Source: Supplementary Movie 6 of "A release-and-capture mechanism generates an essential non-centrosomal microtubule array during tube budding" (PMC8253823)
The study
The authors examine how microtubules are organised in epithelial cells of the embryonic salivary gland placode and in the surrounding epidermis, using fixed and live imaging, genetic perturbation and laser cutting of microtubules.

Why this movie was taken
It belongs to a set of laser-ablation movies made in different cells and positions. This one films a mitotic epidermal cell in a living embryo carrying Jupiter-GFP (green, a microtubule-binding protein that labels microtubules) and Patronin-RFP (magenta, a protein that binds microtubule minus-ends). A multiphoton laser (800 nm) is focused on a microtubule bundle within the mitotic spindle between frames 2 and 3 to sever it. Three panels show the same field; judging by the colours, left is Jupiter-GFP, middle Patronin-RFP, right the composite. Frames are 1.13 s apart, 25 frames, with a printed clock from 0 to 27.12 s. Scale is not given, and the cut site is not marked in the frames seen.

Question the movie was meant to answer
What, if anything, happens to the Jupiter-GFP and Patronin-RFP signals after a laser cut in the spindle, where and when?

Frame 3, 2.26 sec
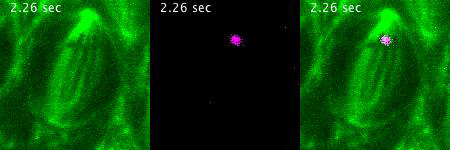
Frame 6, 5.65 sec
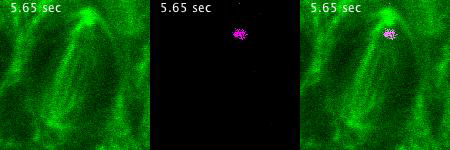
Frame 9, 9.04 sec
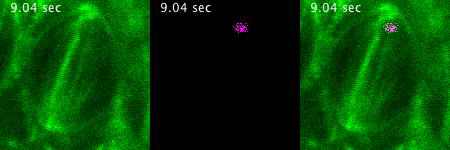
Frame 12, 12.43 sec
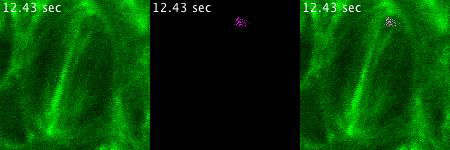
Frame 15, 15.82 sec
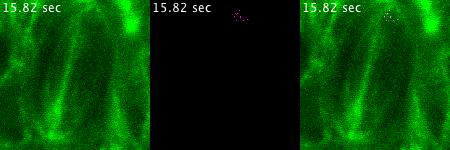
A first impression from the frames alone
Patronin-RFP spot appears within one frame of the cut in an otherwise empty channel, at a site where Jupiter-GFP is lost. Seen: no spot in frames 1-2. A compact, intense spot is present at 2.26 s in the Jupiter-GFP gap, stays strong for several seconds and leaves specks to the end. The intact spindle, including its dense pole, shows no Patronin-RFP at this display setting, so the spot far exceeds any normal spindle signal. Established: Patronin binds minus-ends, and the related CAMSAP1 gathers at cut minus-ends in mammalian spindles within seconds (PMC5706958). Inference: this could be capture by new minus-ends in mitosis, when little Patronin is otherwise visible on the spindle. The roundness, the speed and the failure to follow fibre ends also fit red-only damage fluorescence.

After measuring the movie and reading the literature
Red spot at spindle laser cut, already published
When a laser cuts the spindle of this dividing fly cell, a bright red Patronin spot appears at the cut within about a second; the paper itself reports and plots this as capture of new microtubule ends, but whether it is capture or a red glow made by the laser is untested here.

The tests that would settle the cause come first, because none could be run: the same cut without Patronin-RFP, a cut through dense Jupiter-GFP without microtubules, and a Patronin that cannot bind minus-ends. What follows is what is seen, in one spindle and three companion movies.

The observation holds. The red channel has no signal above threshold in the two frames before the cut and a compact spot in the first frame after it. Its strength is greatest in that frame and is 73% of it by 9 s, with a small rise at frame 6. Later values are unreliable because the spot runs into the clock and the frame edge. Jupiter-GFP at the site drops by about a third. The first reader was right that the black background reflects the display, and only partly right that the spot ignores the fibres: it travels with the pole, closing on it by about 3 pixels. It overlaps the pole-side part of the GFP loss, with the deepest loss beside and below it.

The immediate spot appears in 3 of 3 microtubule-cut movies, counting this one, and in 0 of 1 control movies, where a spot that bright would have been obvious and a faint one missed.

The source paper reports all of this. Its text claims rapid recruitment in mitotic cells; Supplementary Figure 5l shows this cell with an arrowhead on the spot; panels j and k plot 13 spindles against 22 controls. The finding is not new.

The cause is open. Capture fits Patronin biology, and the nearest independent result, CAMSAP1 at cut mammalian spindle fibres, is also immediate, though it peaks at 5-10 s. The published spindle average creeps up after its jump, and in Movie 5 the spot dips and partly returns; both speak against a simply bleaching laser product. On the other side, the spot is strongest at once in 3 of 3 movies, lies on the pole side in the one spindle measured, where new ends should be plus-ends, and draws no measurable red from its surroundings in 2 of 2 movies that allow the test. A control aimed away from microtubules probably also missed dense Jupiter-GFP, so may not exclude GFP turned red; I did not locate its cut. GFP turns red under 405 nm light in living Drosophila cells, but I found no report for an 800 nm cutting pulse.

I put capture and a laser product at 45% each. This is the paper's own result with an untested caveat, and scores low.

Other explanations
1) Laser-made red product, as damage fluorescence or GFP converted to red: 45%. For: full strength at once in 3 of 3 movies; pole-side position in 1 of 1 spindles; the three cut sites were GFP-bright for their field (97th, 92nd, 79th percentile); Drosophila GFP can be turned red in vivo by 405 nm light (PMC4493561). Against: 0 of 1 control movies and the flat control average (n=22); the slight rise in the S5j average; the re-rise in Movie 5; and no paper found showing this with an 800 nm cutting pulse. The control spared microtubules by design, so probably spared dense Jupiter-GFP too, but I did not locate its cut or measure GFP there (inference). 2) Both together: about 7%. 3) Drift or focus bringing in an existing red body: about 2%; onset is locked to the cut in 3 of 3 movies. 4) Display or compression artefact: about 1%; it explains the black background, not the spot.

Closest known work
PMC8253823 (source, opened): the same spot in the same cell, quantified and read as minus-end capture; nothing of the observation is left as new, only an untested caveat. PMC5706958 (opened): GFP-CAMSAP1 reaches cut k-fibre minus-ends in PtK2 cells, peaks at 5-10 s, falls, and moves poleward; same family and assay, different species and tag colour. PMC6469034 (opened): Patronin-GFP on S2 spindle bundles; no spindle-cut result in the passages read. PMC4493561 (opened): GFP turned red by 405 nm light in Drosophila gut cells; different light, tag and tissue. PMC7405548 (opened): chemistry of GFP redding. PMC4575167 (search abstract only): GCaMP green-to-red conversion.

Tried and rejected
Pre-cut spot hidden by the display: none at gain 8, but values clipped to zero cannot be recovered. Drift: whole-field shift f2-f3 is 1 px. Spot fixed in the field: rejected, it moves with the pole. Green emission at the spot as a sign of broad-spectrum debris: small and inconsistent, inconclusive. 'Same size in all cuts': dropped; first-frame FWHM is about 8, 9 and 13 px and Movie 5 is clearly larger. Control sensitivity: an injected spot of amplitude 215 gives 166 against frame maxima of 35-64, but amplitude 40 gives 50 and would be missed. Late decay to a few per cent: dropped, the mask and tracker fail there. Searches for 800 nm damage fluorescence gave nothing usable.

